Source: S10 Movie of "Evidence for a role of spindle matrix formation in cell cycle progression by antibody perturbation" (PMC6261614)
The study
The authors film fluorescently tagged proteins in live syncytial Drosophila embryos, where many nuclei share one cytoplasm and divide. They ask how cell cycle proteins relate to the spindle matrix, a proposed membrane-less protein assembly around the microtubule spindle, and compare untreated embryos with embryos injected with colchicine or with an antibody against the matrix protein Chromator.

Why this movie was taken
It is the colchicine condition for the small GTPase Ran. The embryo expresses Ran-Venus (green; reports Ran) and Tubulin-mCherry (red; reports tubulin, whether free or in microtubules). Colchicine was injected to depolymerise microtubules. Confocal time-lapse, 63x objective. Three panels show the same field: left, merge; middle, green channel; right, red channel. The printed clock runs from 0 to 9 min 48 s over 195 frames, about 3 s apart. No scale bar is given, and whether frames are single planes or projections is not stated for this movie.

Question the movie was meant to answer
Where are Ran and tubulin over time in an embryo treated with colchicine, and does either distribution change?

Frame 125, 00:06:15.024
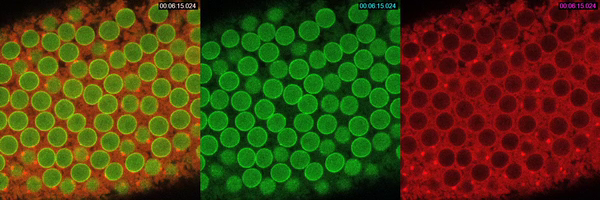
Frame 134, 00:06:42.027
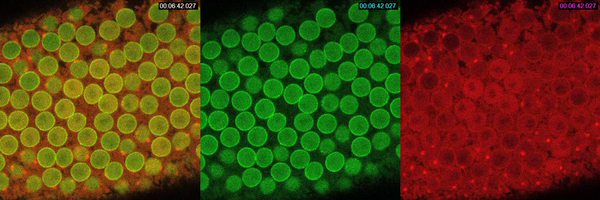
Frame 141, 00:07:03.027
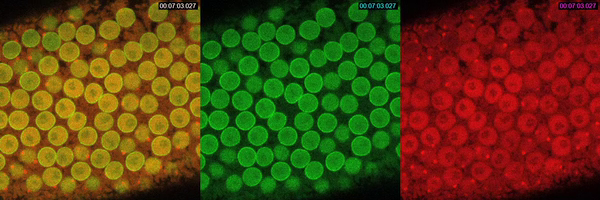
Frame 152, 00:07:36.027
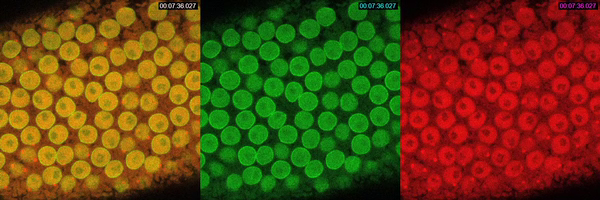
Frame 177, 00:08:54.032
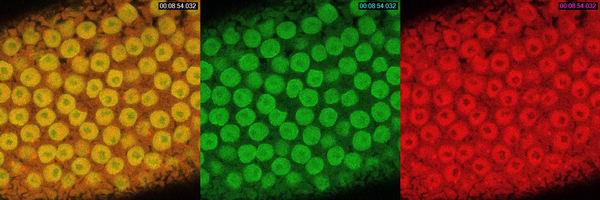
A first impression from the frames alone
The nucleus that leaked and resealed is then late to open at mitotic entry. Followed through the close-ups, the nucleus that leaked earlier is the one still dark in tubulin at 6:24 and 6:42, when most nuclei touching its surroundings have filled to about cytoplasmic level. It fills around 6:57 to 7:03, still lags in enrichment at 7:15 to 7:30, shows little of the tubulin-poor centre its neighbours have, and largely catches up by about 8:06. The notes treat the leak and the entry wave separately; the frames link them in one nucleus. One inference is that the leak cost it a mitotic activator or delayed its build-up, since nuclear accumulation of Cdk1-cyclin B and other regulators depends on import. Another is DNA damage or late replication causing both the rupture and a local delay; damaged nuclei in these embryos are known to be handled individually. This would mean entry timing is partly set inside each nucleus and not only by the shared cytoplasm. The main alternative is chance: the nucleus lies toward the late side of the wave, where two or three other nuclei are also late, and this is one nucleus.

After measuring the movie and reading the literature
A leaky nucleus opens slightly late at mitosis
In one colchicine-treated fly embryo, the one nucleus confirmed to let in tubulin and then mostly clear it filled with tubulin at mitosis about 11 seconds later than its close neighbours, but 2 of the other 56 timed nuclei, both nearby, were later still, so no causal link is shown.

First, what could not be tested. There is one confirmed leak, so cause cannot be separated from chance; there is no histone, damage or cyclin B marker, and no second leak to replicate with. The outlier test came out weak.

In a syncytial fly embryo nuclei share cytoplasm, and envelopes become permeable to tubulin in a wave. The first reader saw one nucleus leak, reseal, then open late, and proposed that the leak or underlying damage set it back.

The leak is real. The same nucleus was tracked through the movie. Its tubulin ratio rose from 0.55 to 0.70 over about 16 frames and returned to 0.54. Ran interior, rim brightness and radius did not change, so this is not a focus shift. Clearing was partial: it entered mitosis with more tubulin than typical (0.54 against 0.43). Rupture and resealing of membrane were not seen; they are inferred. The scan flagged 21 other nuclei, 13 at frames 18-19, probably focus or tracking; these were not individually checked.

The lateness is real but modest. Half-filling came at frame 138.6, against 132.4-134.8 in five of six nearest neighbours, a lag of 11-15 seconds. Against a fitted wave it is late by about 3.5 frames, only 1.7-2.1 standard deviations, third of 57; a flexible fit gives z 1.96. Two other nuclei of 56, in the same corner, filled later, as did one at the image edge. They started too bright for the leak scan, so earlier leaks in them are untested. They lie beyond an on-time nucleus, so lateness is patchy rather than a smooth gradient.

The claimed weak tubulin-poor centre is not borne out: it was at least as hollow as typical. Ran-rim loss was not unusually late, though that readout is weak.

Evidence against my reading: in colchicine/dextran S18 (39 nuclei) and untreated S9 (35), the largest lateness off the wave was 6.5 s, so a lag of about 10.5 s is unusual between embryos. Within this embryo it is not.

The paper's passages and Fig 6 show neither event. The nearest paper opened, PMC13197460, has damaged fly nuclei losing envelope integrity and arresting while neighbours divide, a different outcome. Seven searches found no report linking a resealed leak to late entry.

I judge scatter plus location most likely (60%), a leak-caused delay 18%, a shared cause 12%, a readout artefact 10%. Puncturing single nuclei, with histone and cyclin B markers, would decide it.

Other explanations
1) The leak itself delayed this nucleus through lost or poorly imported mitotic regulators: about 18%. For: local lag 11-15 s, larger than any in S9/S18; late onset; residual tubulin before entry (0.54 against 0.43). Against: nuclear Ran-Venus did not fall (132 to 130), so the leak was mild; two nearby nuclei are later without a confirmed leak. No cyclin B or Cdk1 readout here. 2) Common cause (DNA damage, late replication): about 12%. For: damaged nuclei in these embryos behave individually. Against: those arrest and are lost, whereas this one fills fully (top ratio 1.61). No DNA or damage marker here. 3) Readout artefact (focal depth, baseline, normalisation): about 10%. For: timing correlates with radius (rho -0.43) and baseline (rho 0.32); nucleus 10 has a raised baseline. Against: ordinary radius 10.4 px, strong Ran rim (rank 5 of 57), and late on the absolute crossing of cytoplasmic level, frame 137.6 against 133.4 median.

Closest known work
Nearest opened: PMC13197460 (passages): in syncytial fly embryos, nuclei after mitotic failure show a DNA damage response, lose envelope integrity (NLS-GFP, SLBP), arrest and are lost while neighbours divide. Same: individual nuclei with faulty envelope or damage behave differently in shared cytoplasm. Differs: arrest and loss, no resealed leak followed by a seconds-long delay, no colchicine. Left as new: one leak that largely cleared, in a nucleus that later filled late, with no causal link. Abstracts only, not opened: PMC3813724 (mitotic wavefronts); PMC7948514 (replication forks delay envelope breakdown in Xenopus extract); PMC5700101 (Polo nuclear entry needed at mitotic entry); PMC6451007 (tubulin exported by CRM1, a possible clearing route); PMC8657813 (ESCRT repair of interphase ruptures). Seven searches found no paper tying a transient nuclear leak in a syncytium to late mitotic entry.

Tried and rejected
First two segmentations (threshold/watershed; small-scale LoG) mis-split nuclei or locked on rims; a check returned nothing; disc-filter seeds with patch tracking placed labels on nuclei by eye at four frames. A check's timing failed on missing values and was redone. Rejected: leak as focus change; size or crowding as cause (radius 10.4 against 10.1; spacing 23.2 against 24.1 px); weak tubulin-poor centre. LIMIT: the scan flags 22 nuclei in S10 with a rise above 0.04, 13 of them at frames 18-19 and several larger than nucleus 10's 0.10. The shared frame suggests focus shift or early tracking (inference); only nucleus 10 was profile-checked in both channels, so it is the only confirmed leak, not proven the only leak. Flagged nucleus 57 is also late, whereas flagged 23, 44, 54, 62 fill early, at frames 131-132 (a check map).

